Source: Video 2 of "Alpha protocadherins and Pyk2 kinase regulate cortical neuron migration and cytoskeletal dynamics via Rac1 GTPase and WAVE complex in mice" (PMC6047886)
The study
The authors put plasmids into the embryonic mouse cortex by in utero electroporation and test what alpha protocadherins, the kinase Pyk2 and their partners do in neuron migration, cell shape and the actin cytoskeleton.

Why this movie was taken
It compares living neurons with and without extra Pyk2. Embryos were electroporated at E15.5 with control or Pyk2-overexpressing (Pyk2OE) plasmids together with a GFP plasmid; coronal brain slices (250 µm) were cut at E17.5, cultured and imaged by confocal microscopy (10-15 optical sections, 3 µm steps). White signal is presumably GFP, which fills electroporated cells; it does not report Pyk2 level or activity. Left panel: control, with several labelled cells. Right panel: Pyk2OE, a smaller cropped field. One frame per 15 min; printed clock 00:00 to 09:00 (h:min). The caption gives the scale bar, drawn in the control panel, as 10 µm, but the legend of the related figure gives 20 µm, so absolute size is uncertain. The direction of the cortical surface is not marked.

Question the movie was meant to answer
How do the position of the cell body and the shape of the processes change over time in a control neuron and in a Pyk2OE neuron?

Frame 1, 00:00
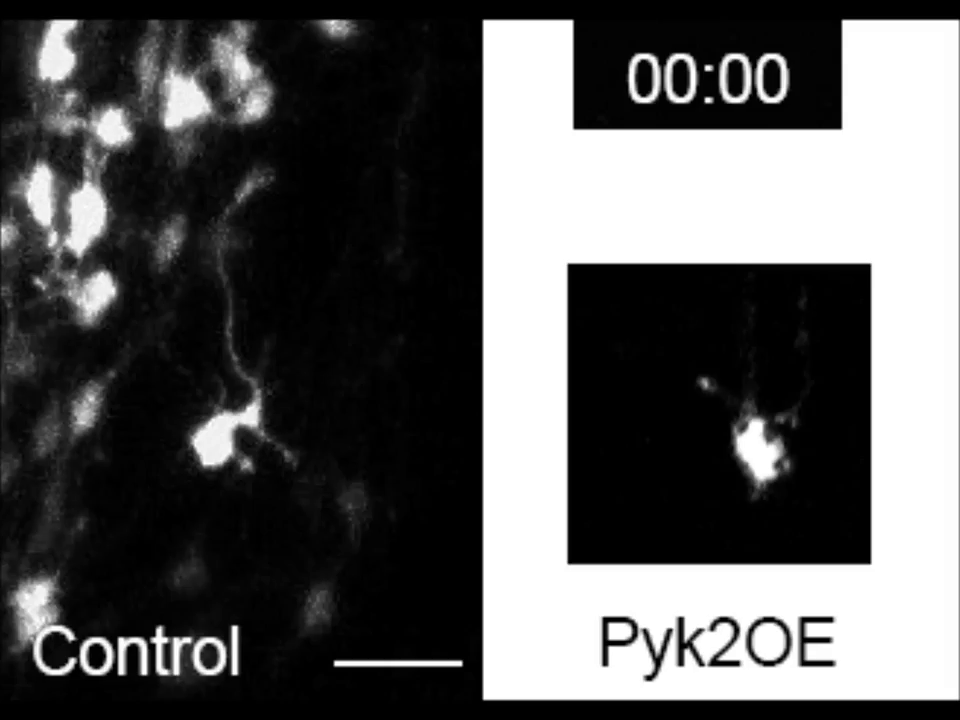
These are young projection neurons, labelled as their progenitors divided at E15.5 and now, two days later, probably on their way to the cortical plate. From other work, such neurons pass through a multipolar stage, extending and retracting processes in several directions, then become bipolar (PMC4231986): one process becomes a leading process, grows along radial glia toward the pia, and the nucleus is pulled into it in steps. Actin remodelling and adhesion turnover drive the process tip, while microtubules and actomyosin move the nucleus. Pyk2, a focal adhesion kinase relative, acts on adhesion and actin signalling, so the experiment asks whether excess Pyk2 alters process shape and cell body movement.

The isolated control neuron already looks polarised: its soma tapers into a thick stub that continues as one long, thin process, ending in a broader tip that is probably a growth cone. It still keeps a few short side branches, so it may only recently have left the multipolar stage. The Pyk2OE neuron has a compact soma bearing a short process with a swollen tip, with no thick dominant one. Two faint long processes also reach its soma, though either could be a passing fibre of another cell. GFP shows shape only, and a single frame reveals neither movement nor a Pyk2 effect. The long processes probably point toward the pia, but the surface is unmarked.

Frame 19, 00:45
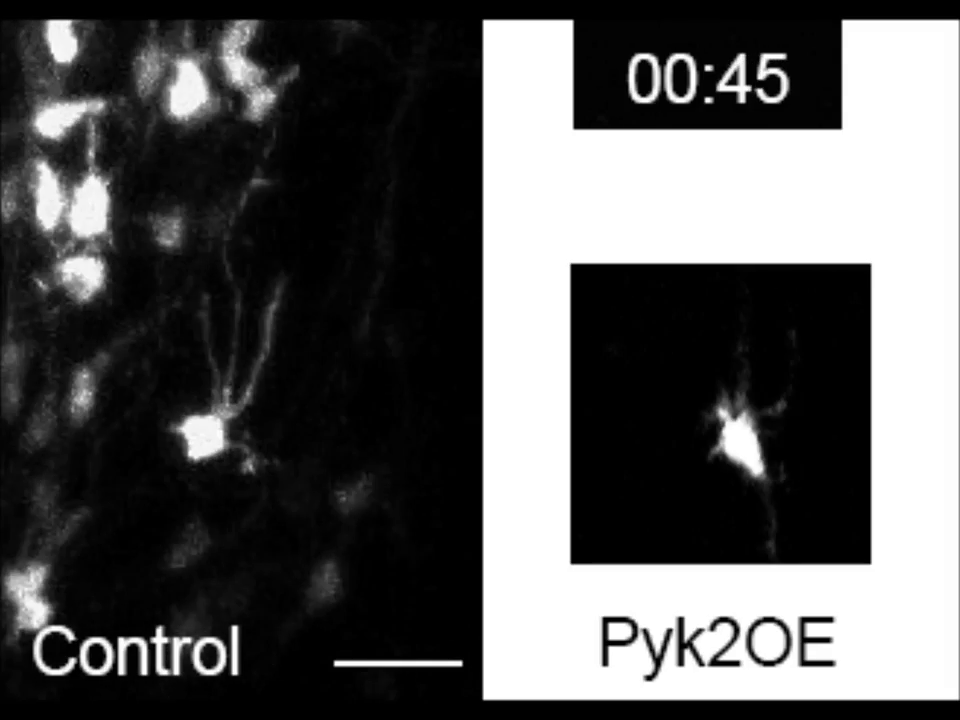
The control neuron is branching its leading side while its soma stays almost in place. From the thick stub it sends up a second process, then lengthens a short side branch into a third, so three processes now run roughly parallel in one direction. The stub has shortened into the soma, so all three arise close to the cell body. The original process forked at its tip, then one branch extended beyond the fork, as expected of a growth cone exploring. Actin-driven protrusion, stabilised by microtubules, probably builds these branches. My earlier reading that this cell had settled into a single leading process was premature.

The Pyk2OE neuron withdraws its swollen-tipped process by 00:30 and shortens one of the two faint long ones; the other persists beside it. The cell becomes spindle-shaped with short spiky protrusions, and a thin process now extends from the opposite pole, possibly a trailing process or nascent axon. Its soma shifts sideways by under half its width, and faint fibres around it edge the same way, so part of that shift belongs to the tissue. Both cells remodel without clear migration, and neither change can yet be attributed to Pyk2.

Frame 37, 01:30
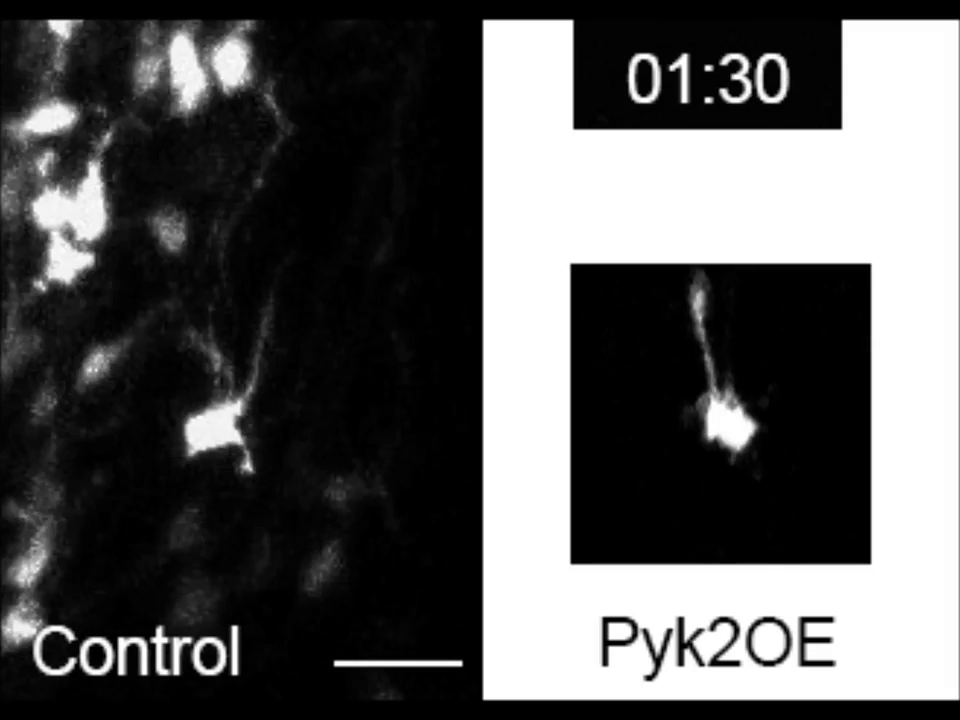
The Pyk2OE neuron is replacing several weak processes with one dominant one. A short spike on its leading side shoots out mostly within 30 minutes, reaching about two soma lengths by 01:15, and then meets the edge of the field. Its tip swells, probably into a growth cone or a cytoplasmic bulge. Meanwhile, the opposite-pole process lengthens until 01:00, then fades from view, and the side branch shrinks. The opposite process is therefore more likely a transient neurite than the nascent axon I suggested, unless it left the imaged sections. The soma rounds up and edges toward the new process by about a third of its length, too little to call a nuclear step.

The control neuron keeps its three processes but redistributes material among them. One lengthens, then its base fills as the soma bulges into it, leaving the soma stretched toward the shared origin; a second shortens and broadens. The original long process persists faintly. Local actomyosin flow and microtubule-based transport probably drive this competition. Extra Pyk2 evidently does not prevent process growth in this cell, but a Pyk2-specific difference cannot be inferred from one neuron each.

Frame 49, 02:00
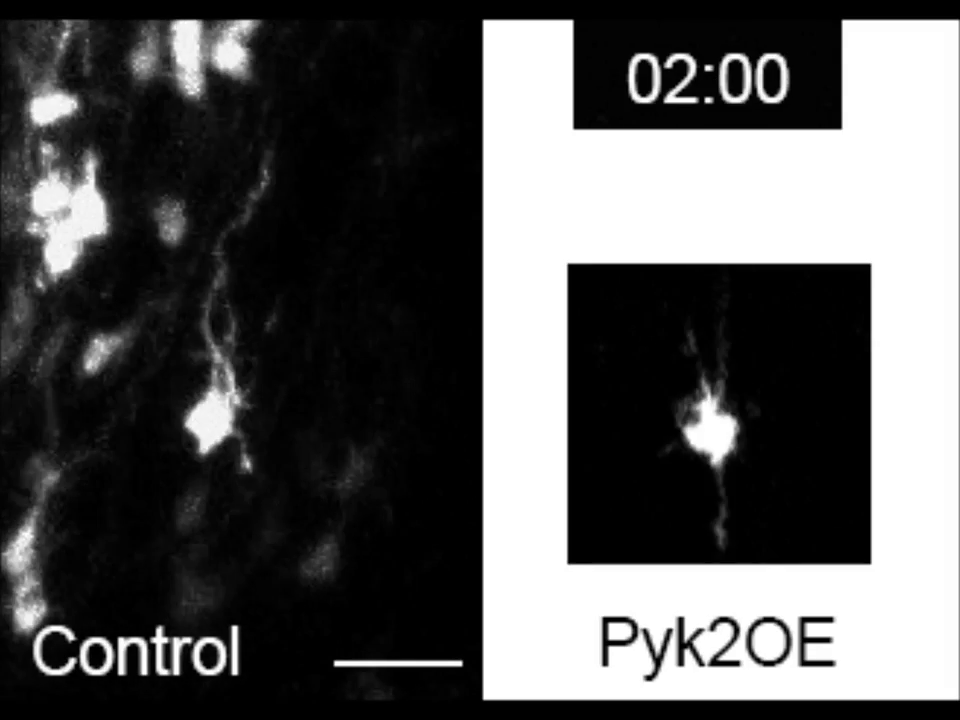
The Pyk2OE neuron abandons the process that seemed to be winning and sprouts at the opposite pole. The thick leading process shortens slightly and its tip shrinks, then within 15 minutes it collapses to a short, faint remnant beside the faint long process that has been there from the start. A new process with a slightly swollen tip appears at the opposite pole, so the dominance I described was transient. Actin disassembly with loss of tip adhesion could explain the collapse, although movement out of the imaged sections could contribute. The soma rounds up but stays almost in place.

The control neuron consolidates instead. Its right-hand process, the one I thought was gaining material, fades to a fragment, while the original long process brightens and thickens. A second process now runs closely alongside its lower part, and fine spikes, probably filopodia, surround their base. The long process loses some of its visible far end, so it is strengthening without advancing. The soma becomes compact and tapers toward this bundle, perhaps re-establishing a leading pole, but has not translocated.

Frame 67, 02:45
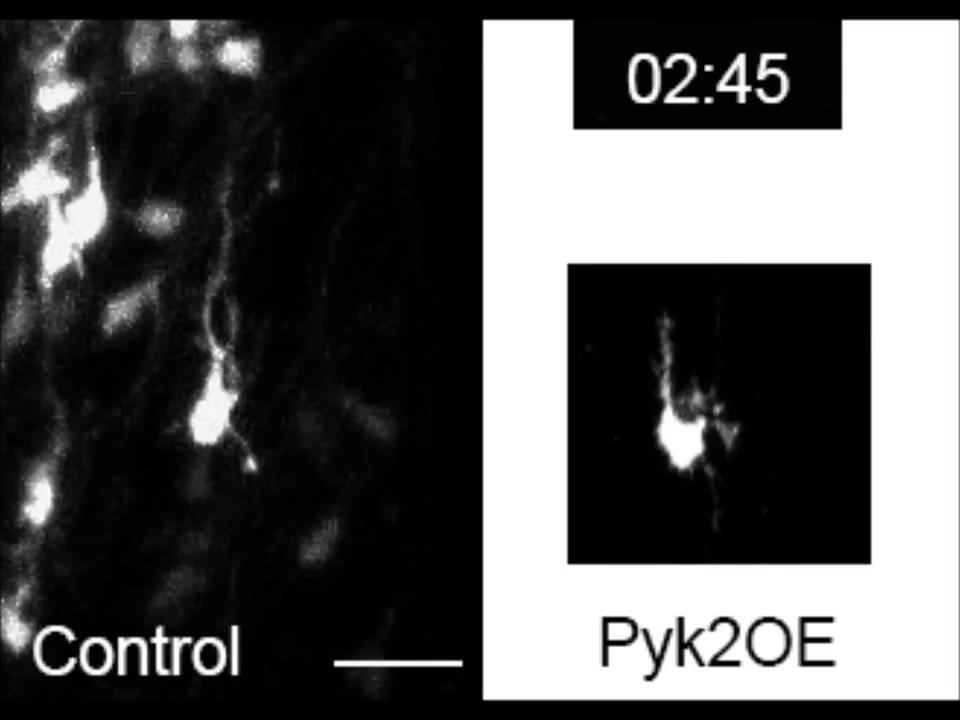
The Pyk2OE neuron is still switching between processes, and now its cell body moves with one of them. The opposite-pole process first shrinks to a stub while several blunt, branched protrusions sprout on the other side, so neither pole holds for long. One thick process then replaces these protrusions as the opposite process briefly returns. The soma widens toward the new process's base and shifts sideways by roughly half its width, mostly in the last 15 minutes, leaving thin remnants at its former position. Faint fibres around it barely move meanwhile, so this shift belongs to the cell. Actomyosin contraction with uneven adhesion release could produce it, but there is no net advance along the process.

The control neuron keeps its bundle and short bulb-tipped side process. Its soma stretches into the bundle, rebuilding a tapered leading pole, without translocating. A labelled neighbour advances steadily behind a thin leading process in the same direction, so the slice supports migration and this is probably the pial direction.

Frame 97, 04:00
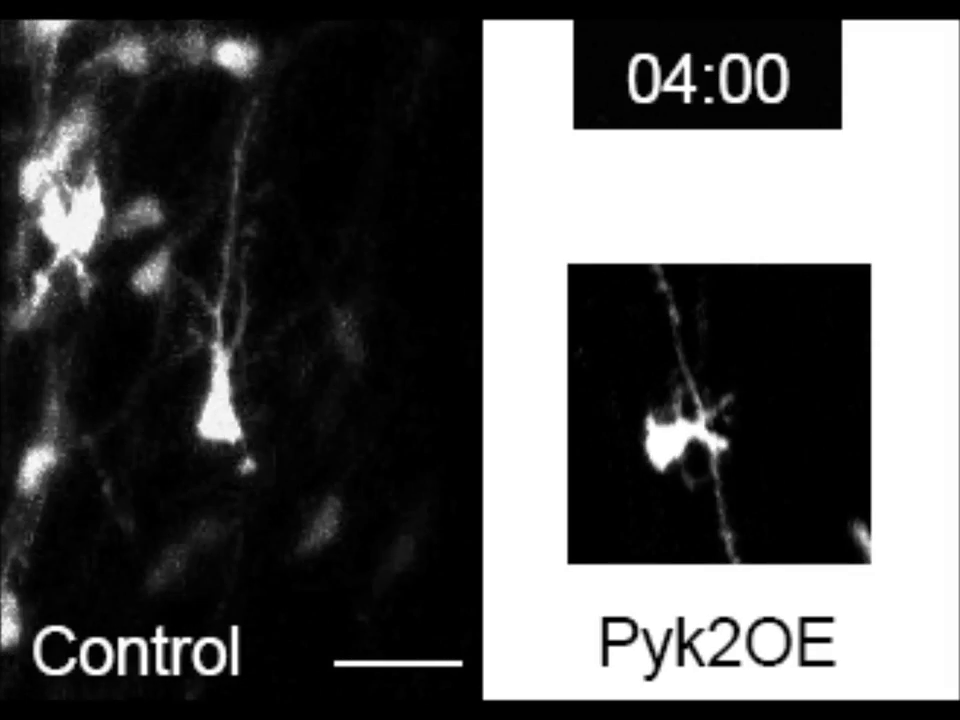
The Pyk2OE neuron is turning its unstable protrusions into a long bipolar axis, but its soma sits off to the side of it. The thick process collapses within 15 minutes into blunt protrusions. Branched processes then lengthen toward the presumed rear, followed by swollen-tipped processes at both ends. By 04:00 two thin processes run in nearly one line beyond the crop, joined to the soma by a thick sideways arm. The axis arises where I described remnants of the soma's former position, so those were probably live attachment sites. Its upper half runs close to the faint long process that has persisted here from the start, which suggests growth along an existing fibre, radial or axonal, though a neighbour's process could contribute to the line. Whether the soma will be drawn into the axis is unresolved.

The control neuron consolidates instead: its main process straightens and extends markedly, and its soma becomes a cone tapering into it. The rear bulb keeps its position; the thread to it looks shorter because the soma's base broadens toward it, so the bulb is probably anchored. Fine side branches persist at the front. Traction and microtubule bundling may be straightening the main process, but the soma has not yet translocated.

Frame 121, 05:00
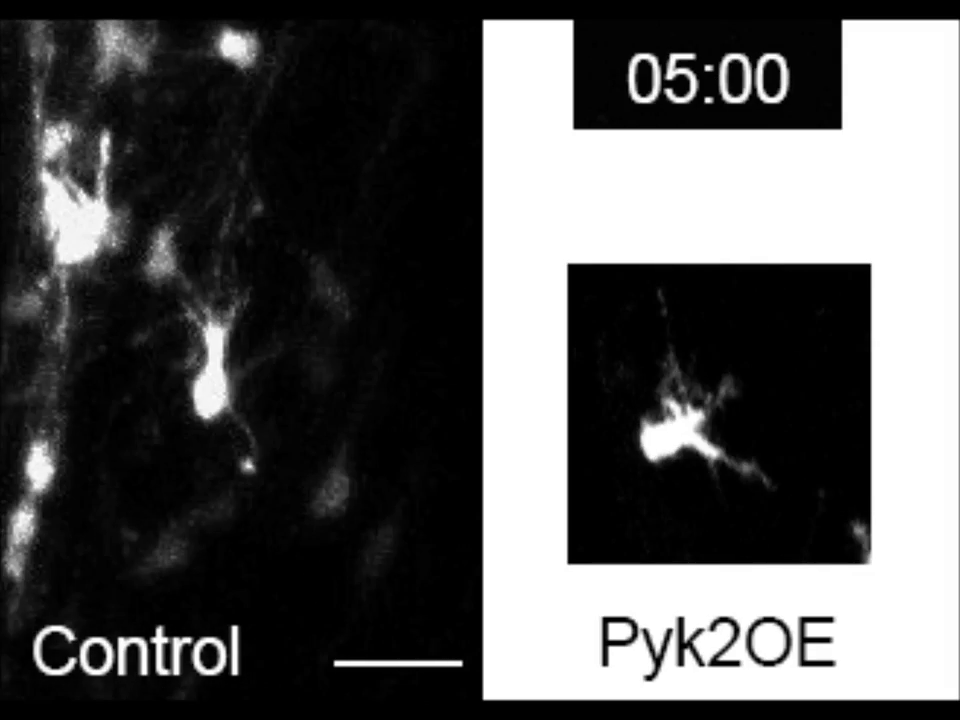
The control neuron begins to translocate, while the Pyk2OE neuron dismantles its new axis. In the control, the thick front of the cell pushes forward first and the soma narrows and lengthens; the rear follows mainly in the last 15 minutes, leaving a rounded soma behind a thick neck. The net advance is about a third of a soma length. The rear bulb stays put while a thin thread lengthens behind the soma, which supports anchorage there. This front-then-rear order fits pulling along microtubules plus actomyosin contraction behind the nucleus, though GFP shows neither. Yet the long leading process fades into a fan of short branches, by withdrawal or drift out of the sections.

In the Pyk2OE neuron, the rearward process shortens to a thin stub by 04:30 and is barely visible by 05:00, as an oblique process takes over from the same sideways arm. The opposite process then thins and shortens above branched protrusions. Their shortening suggests both belonged to this cell. The soma stays outside the lost axis, so its bipolarity was not stable.

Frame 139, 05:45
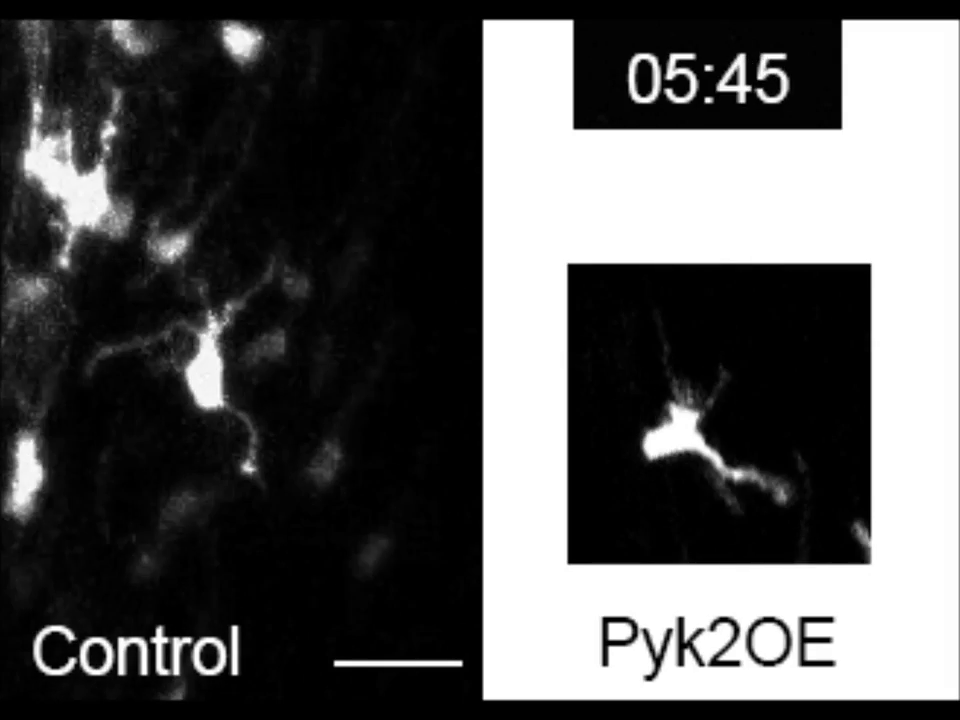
The control neuron keeps inching forward but now branches ahead of its soma, while the Pyk2OE neuron puts its material into one process pointing obliquely away from the presumed pia. In the control, the soma fills its neck and becomes a cone; its rear advances only about a tenth of the cell's length, slower than before. The fan resolves into diverging branches: a forward one loses prominence as a sideways one reaches roughly a soma length, so the neuron is probably sampling new adhesion sites. The trailing thread extends past its bulb, most clearly at 05:30. The bulb is therefore not the process's end, as I implied, and this could be a nascent axon.

The Pyk2OE neuron first shortens the oblique process as a side branch lengthens; within 15 minutes this reverses, and the oblique process thickens, then swells at its tip as the opposing ones thin. Its soma tapers toward this process but stays put, so process growth again outpaces body movement.

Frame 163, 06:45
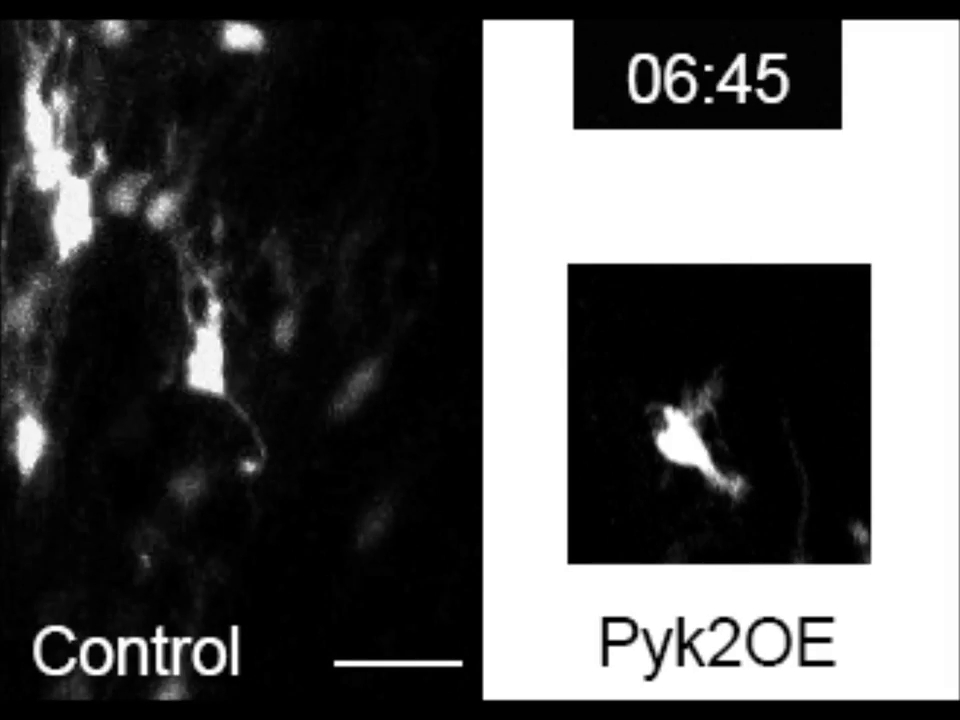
The control neuron stops exploring sideways and refocuses on the presumed pial direction as its soma creeps forward. Its long sideways branch persists at 06:00, then breaks up into fragments within 15 minutes while slender forward processes appear. An oblique branch lengthens until 06:30, then fades, leaving two closely spaced forward processes above a thickened neck. This supports the sampling idea: poorly anchored branches are probably withdrawn, although drift out of the sections could hide some. The soma's rear advances about a fifth of its length, gradually rather than in one jump. The bulb behind stays fixed while the thread to it lengthens and thickens, supporting anchorage there, and a faint continuation beyond it keeps the nascent axon possible.

The Pyk2OE neuron loses another dominant process. The oblique one thins and sprouts spikes, then collapses by 06:15 to a short, thick stub. Opposing branches grow briefly, then shrink to a faint tuft. The soma withdraws its side lobe and lines up with the stub, more a reshaping than migration.

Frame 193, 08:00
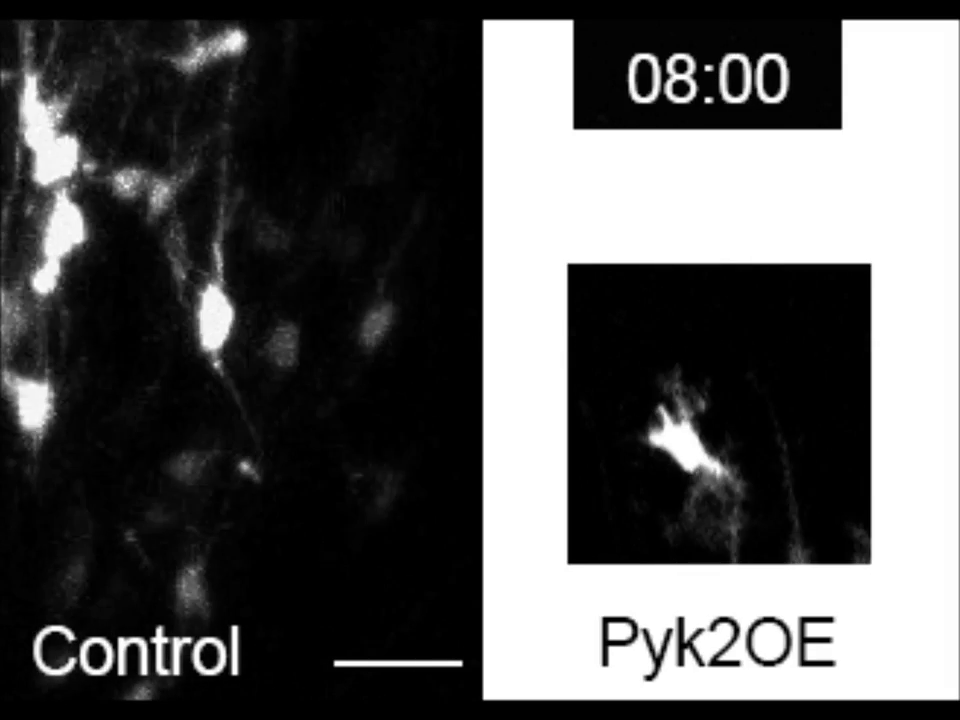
The control neuron settles on one leading process and moves its soma into it, while the Pyk2OE neuron keeps sprouting without advancing. In the control, one forward branch extends to several soma lengths by 07:30, although a neighbour's process may contribute to its far end. The soma fills the neck and bulges into both arms of the fork, then narrows into the longer branch as the other fades almost to detachment. Its rear advances in uneven increments, by about half a soma length in total. The branch with better traction probably captures the nucleus-pulling machinery. The trailing thread straightens while its bulb stays fixed, which suggests tension against an anchor. Labelled neighbours also advance in the same direction.

The Pyk2OE soma stays in place. The tuft on its presumed pial side becomes several blunt prongs. Beyond the opposite stub, faint material already lies at the far edge of the field by 07:00 and reaches the stub by 07:30 as a branching meshwork. Because it comes toward the stub rather than out of it, this is more likely another labelled cell entering the sections than new branches, though the two cannot be separated once they touch. A separate thin process, probably a neighbour's, runs past the stalled soma. Continued sprouting without a stable leading process probably leaves this soma without directed pull.

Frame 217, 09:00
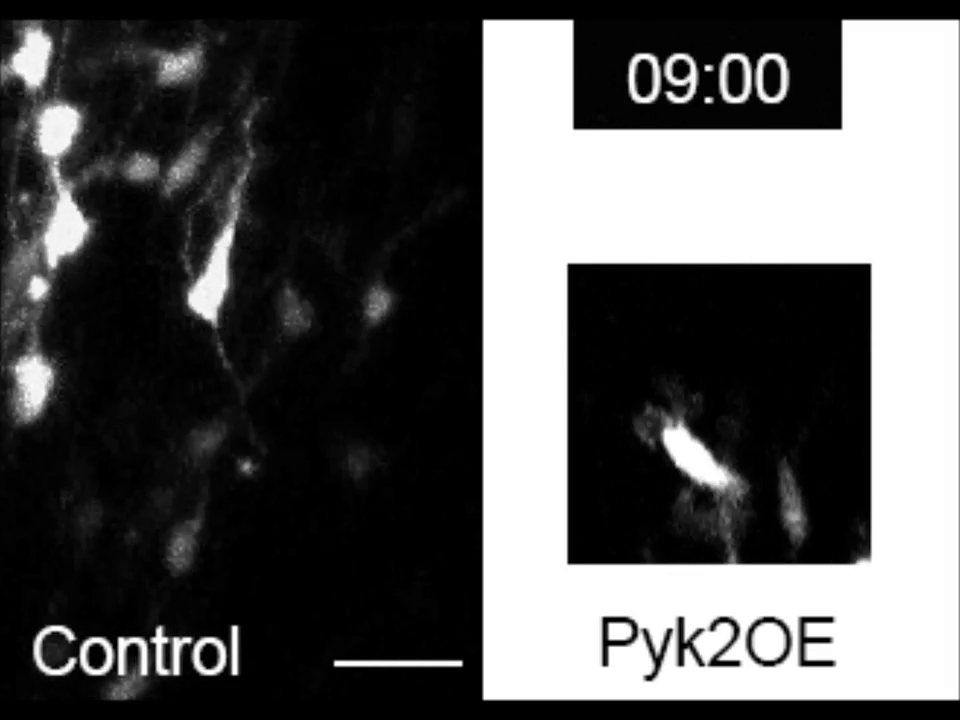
The control neuron pulls its soma into the chosen leading process, while the Pyk2OE neuron loses its prongs and stays put. In the control, the process thickens from its base by 08:45, and the soma becomes a long cone whose front advances nearly a soma length; the rear follows by under half, mainly after 08:15. This again fits forward traction followed by rear contraction. The losing fork arm persists and now joins the soma near its rear, so it did not detach, as I had suggested it might; the soma has probably slid past the branch point. The trailing thread lengthens behind it.

The Pyk2OE neuron appears to extend one thick rearward branch by 08:30, which shortens by 08:45 and is gone at 09:00. It lies within the faint meshwork, which persists, so part of it may belong to another cell. By 09:00 the soma is smooth and elongated, with faint tufts and no dominant process. Yet a labelled neighbour's soma follows its leading process into view by 08:30, then pauses. This neighbour was electroporated in the same cortex and so probably also carries the Pyk2 plasmid; the tissue permits some movement, and excess Pyk2 may not stop every cell. The pair suggests that excess Pyk2 destabilises polarity, but one cell each cannot establish that.

